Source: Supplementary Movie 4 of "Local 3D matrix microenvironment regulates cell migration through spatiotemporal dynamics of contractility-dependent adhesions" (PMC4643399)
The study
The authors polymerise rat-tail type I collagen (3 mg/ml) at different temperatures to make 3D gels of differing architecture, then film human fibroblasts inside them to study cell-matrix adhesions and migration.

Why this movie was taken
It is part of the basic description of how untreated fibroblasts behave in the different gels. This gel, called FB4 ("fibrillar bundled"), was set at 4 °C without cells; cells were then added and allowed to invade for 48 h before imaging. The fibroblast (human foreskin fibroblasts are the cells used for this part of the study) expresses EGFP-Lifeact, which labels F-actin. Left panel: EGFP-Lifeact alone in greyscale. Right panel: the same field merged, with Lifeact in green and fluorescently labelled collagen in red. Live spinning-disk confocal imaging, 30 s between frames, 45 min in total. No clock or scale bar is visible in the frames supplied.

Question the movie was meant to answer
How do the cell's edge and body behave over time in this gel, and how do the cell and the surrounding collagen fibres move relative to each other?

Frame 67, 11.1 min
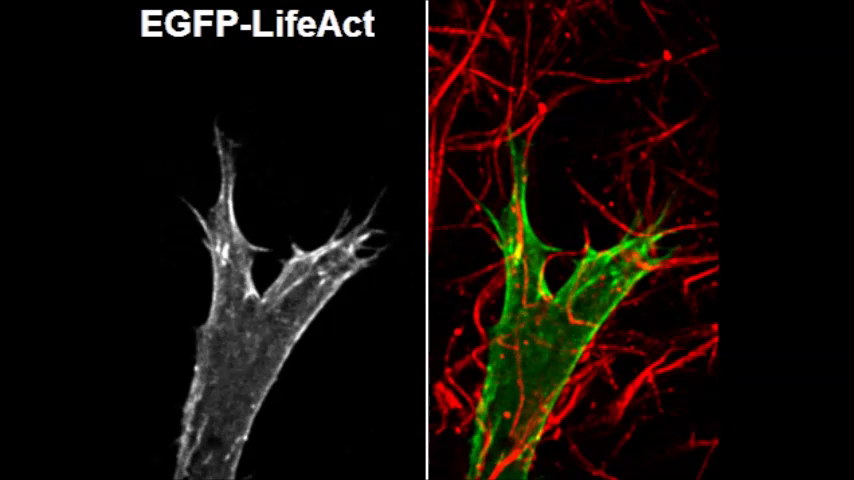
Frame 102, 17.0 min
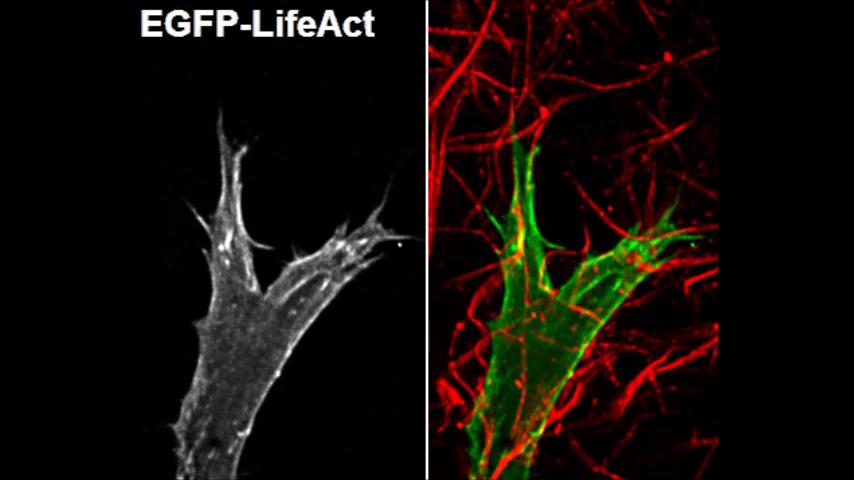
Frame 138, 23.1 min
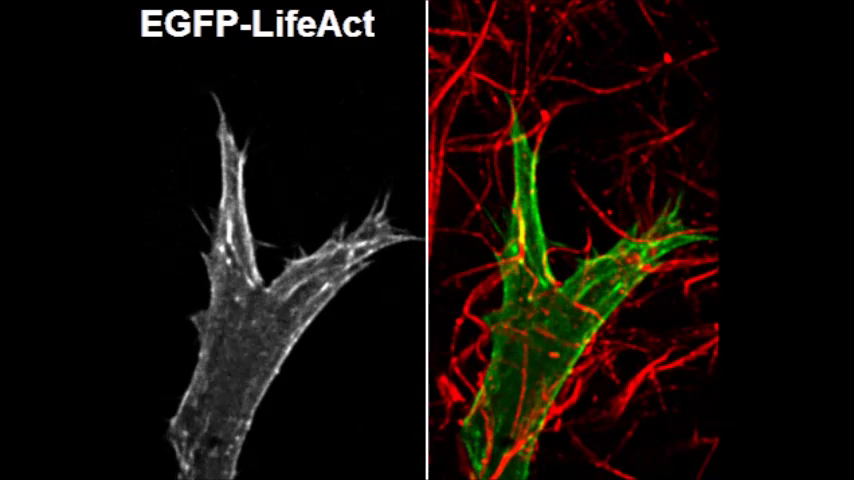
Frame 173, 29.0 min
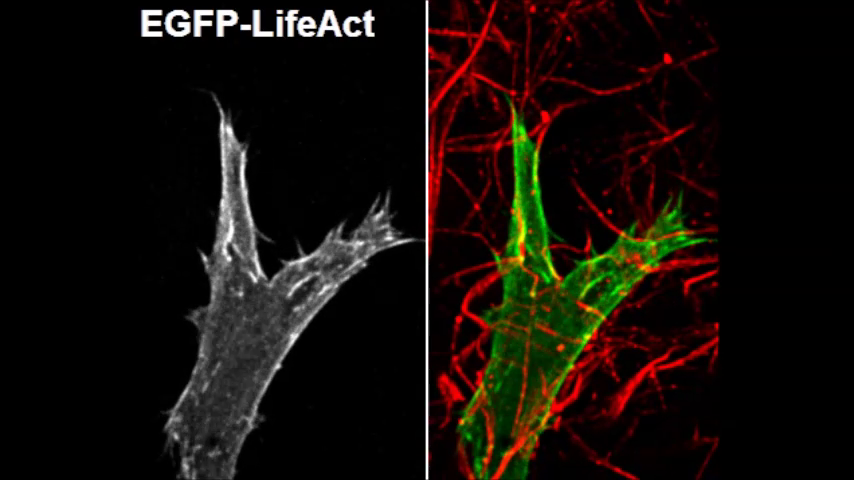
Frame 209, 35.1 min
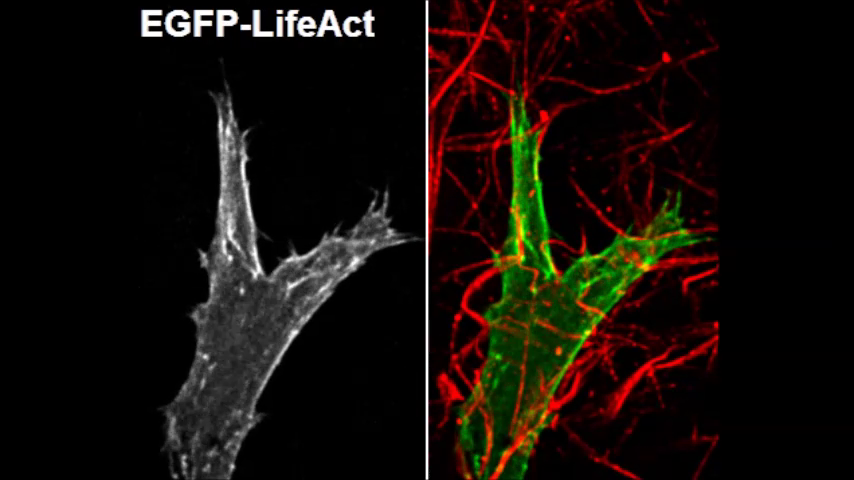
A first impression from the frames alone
A collagen-positive particle switches between forward creep, a fast sideways hop and confined jitter. Seen: from about 10 to 21.7 min the spot moves steadily toward the front and ends up beside the longitudinal fibre. Between 21.7 and 23.1 min it shifts well to one side, covering more distance per minute than before. It then wanders within a small area until 45 min, with another sideways-rearward shift at about 42-44 min. Neighbouring fibres do not follow. Established: material bound to the dorsal surface is usually carried rearward by actin flow in migrating cells. Inference: forward creep followed by a hop and confinement fits internalised collagen handed from one transport mode to another, or a fragment tethered to a fibre and then released.

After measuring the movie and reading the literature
Collagen speck creeps, hops, then shuttles over fibroblast
In one crawling fibroblast, one bright speck of labelled collagen drifts forward for about 19 minutes, jumps about 4.5 µm sideways once, and then moves back and forth along a short line; this would fit a vesicle of swallowed collagen, but whether it is inside the cell was not tested.

What cannot be tested comes first: this is a projected movie with no membrane, lysosome or microtubule marker, so neither the speck's location nor its motor is known. Everything below rests on 1 particle in 1 cell, with 1 large hop; the full track was shown in none of 4 other movies.

The movement itself is real. The file contains 91 true time points. The particle is followed from 2.5 min, earlier than reported. It creeps about 12 µm forward in 17 min with nearly straight motion, faster than well-matched fibres and Lifeact texture nearby. Between 21.5 and 23 min it crosses about 4.5 µm in two bursts with a pause. The background does not shift, the destination was empty, and the origin empties at the same step, so one particle is much the simplest reading. Its brightness was lower early in the creep, so focus did change at some stage. Afterwards it is confined but not jittering at random: it shuttles along a diagonal three times longer than wide, with a 1.9 µm backward jump near 30.5 min which the reader missed.

I think swallowed collagen in ordinary vesicle transport is most likely, at about 70%. The particle leaves the fibre beside it without recoil. Some Lifeact signal accompanies it in all windows. Cells in 2 of 4 sister movies hold many collagen puncta. Several results weaken this. Some displaced Lifeact controls come close to the spot's value, and the brightest fibres inside the cell show a small excess too. The creep rate resembles the published migration rate for this gel, but local material moves more slowly than the particle and I could not find the nucleus, so carriage by the cell body is unproven. The particle also slows beside the fibre, which a tethered surface fragment would explain; I give that about 20%.

Fibroblast uptake of labelled rat-tail collagen and lysosomes that alternate runs with diffusion are both published. The source paper's searched passages, Fig. 2 and the supplement text read do not mention the event. What remains is one more example of a familiar behaviour. The z-stacks described in the Methods could settle inside versus outside; a lysosome marker and microtubule depolymerisation would address mechanism. I score it low.

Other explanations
1. Extracellular fragment on the cell surface, attached to the longitudinal fibre and released at 21.5 min: about 20%. For: it lies within 5 px of that fibre for about 4 min, slows there, and no z data exist; it also first appears over another fibre bundle. Against: it slides along the fibre faster than the fibre moves; it crept apart from it for about 10 min before contact; no fibre recoil at the hop; two bursts with a pause; new 13 px reversal long after.

2. Autofluorescent lysosomal body, not collagen: about 7%. For: signal in both channels. Against: as bright as saturated collagen. The dye in this movie is not stated; Atto-647N is named for the fixed panels of Fig. 2.

3. Two particles, one leaving focus as the other enters: about 3%. For: brightness was not constant at k12. Against: simultaneous loss and gain, intermediate positions at k44-45.

4. Drift or duplicated frames: under 1%.

5. Retrograde actin flow: wrong direction to explain the creep on its own.

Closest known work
Nearest opened: PMC12595305 (passages). Human foreskin fibroblasts take up Cy3-labelled rat-tail collagen, and collagen lies in LAMP1-positive vesicles of NIH3T3 cells. Same cell type and ligand; there the added collagen is soluble and uptake was read by flow cytometry, and I read no single-vesicle track.

PMC3908945 (opened, passages): lysosomes alternate long directed runs and diffusion. Same motion; no collagen cargo.

PMC9033714 (opened, passages): review of receptor-mediated collagen uptake to lysosomes and a separate phagocytic route; nothing on motion.

PMC2689179 (opened, passages): stellate cells degrade collagen in acidic compartments; no tracking.

PMC6125338 (opening only): myosin II affects vesicle fluctuations in fibroblasts.

LEFT AS NEW: one 45-min track of one collagen speck in a fibroblast in a 3D gel. It adds an example, not a principle.

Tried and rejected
- First tracker stayed on the longitudinal fibre after k43; re-seeded by eye at the hop.
- Looked for a nucleus front advancing with the spot: not clear.
- Automatic linking of interior maxima: the spot gives the fastest net motion, 1 of 166 tracks (2.65 px/step; 90th percentile 0.61), but fibre maxima contaminate the set and the search radius of about 8 px cannot capture a hop, so it says nothing on how common hops are.
- Bead jitter control returned NaN; background registration and outside-cell tracks (median step 0.30 px) stand in.
- Movie 8 steps of 17-24 px may be mislinks and are not counted.

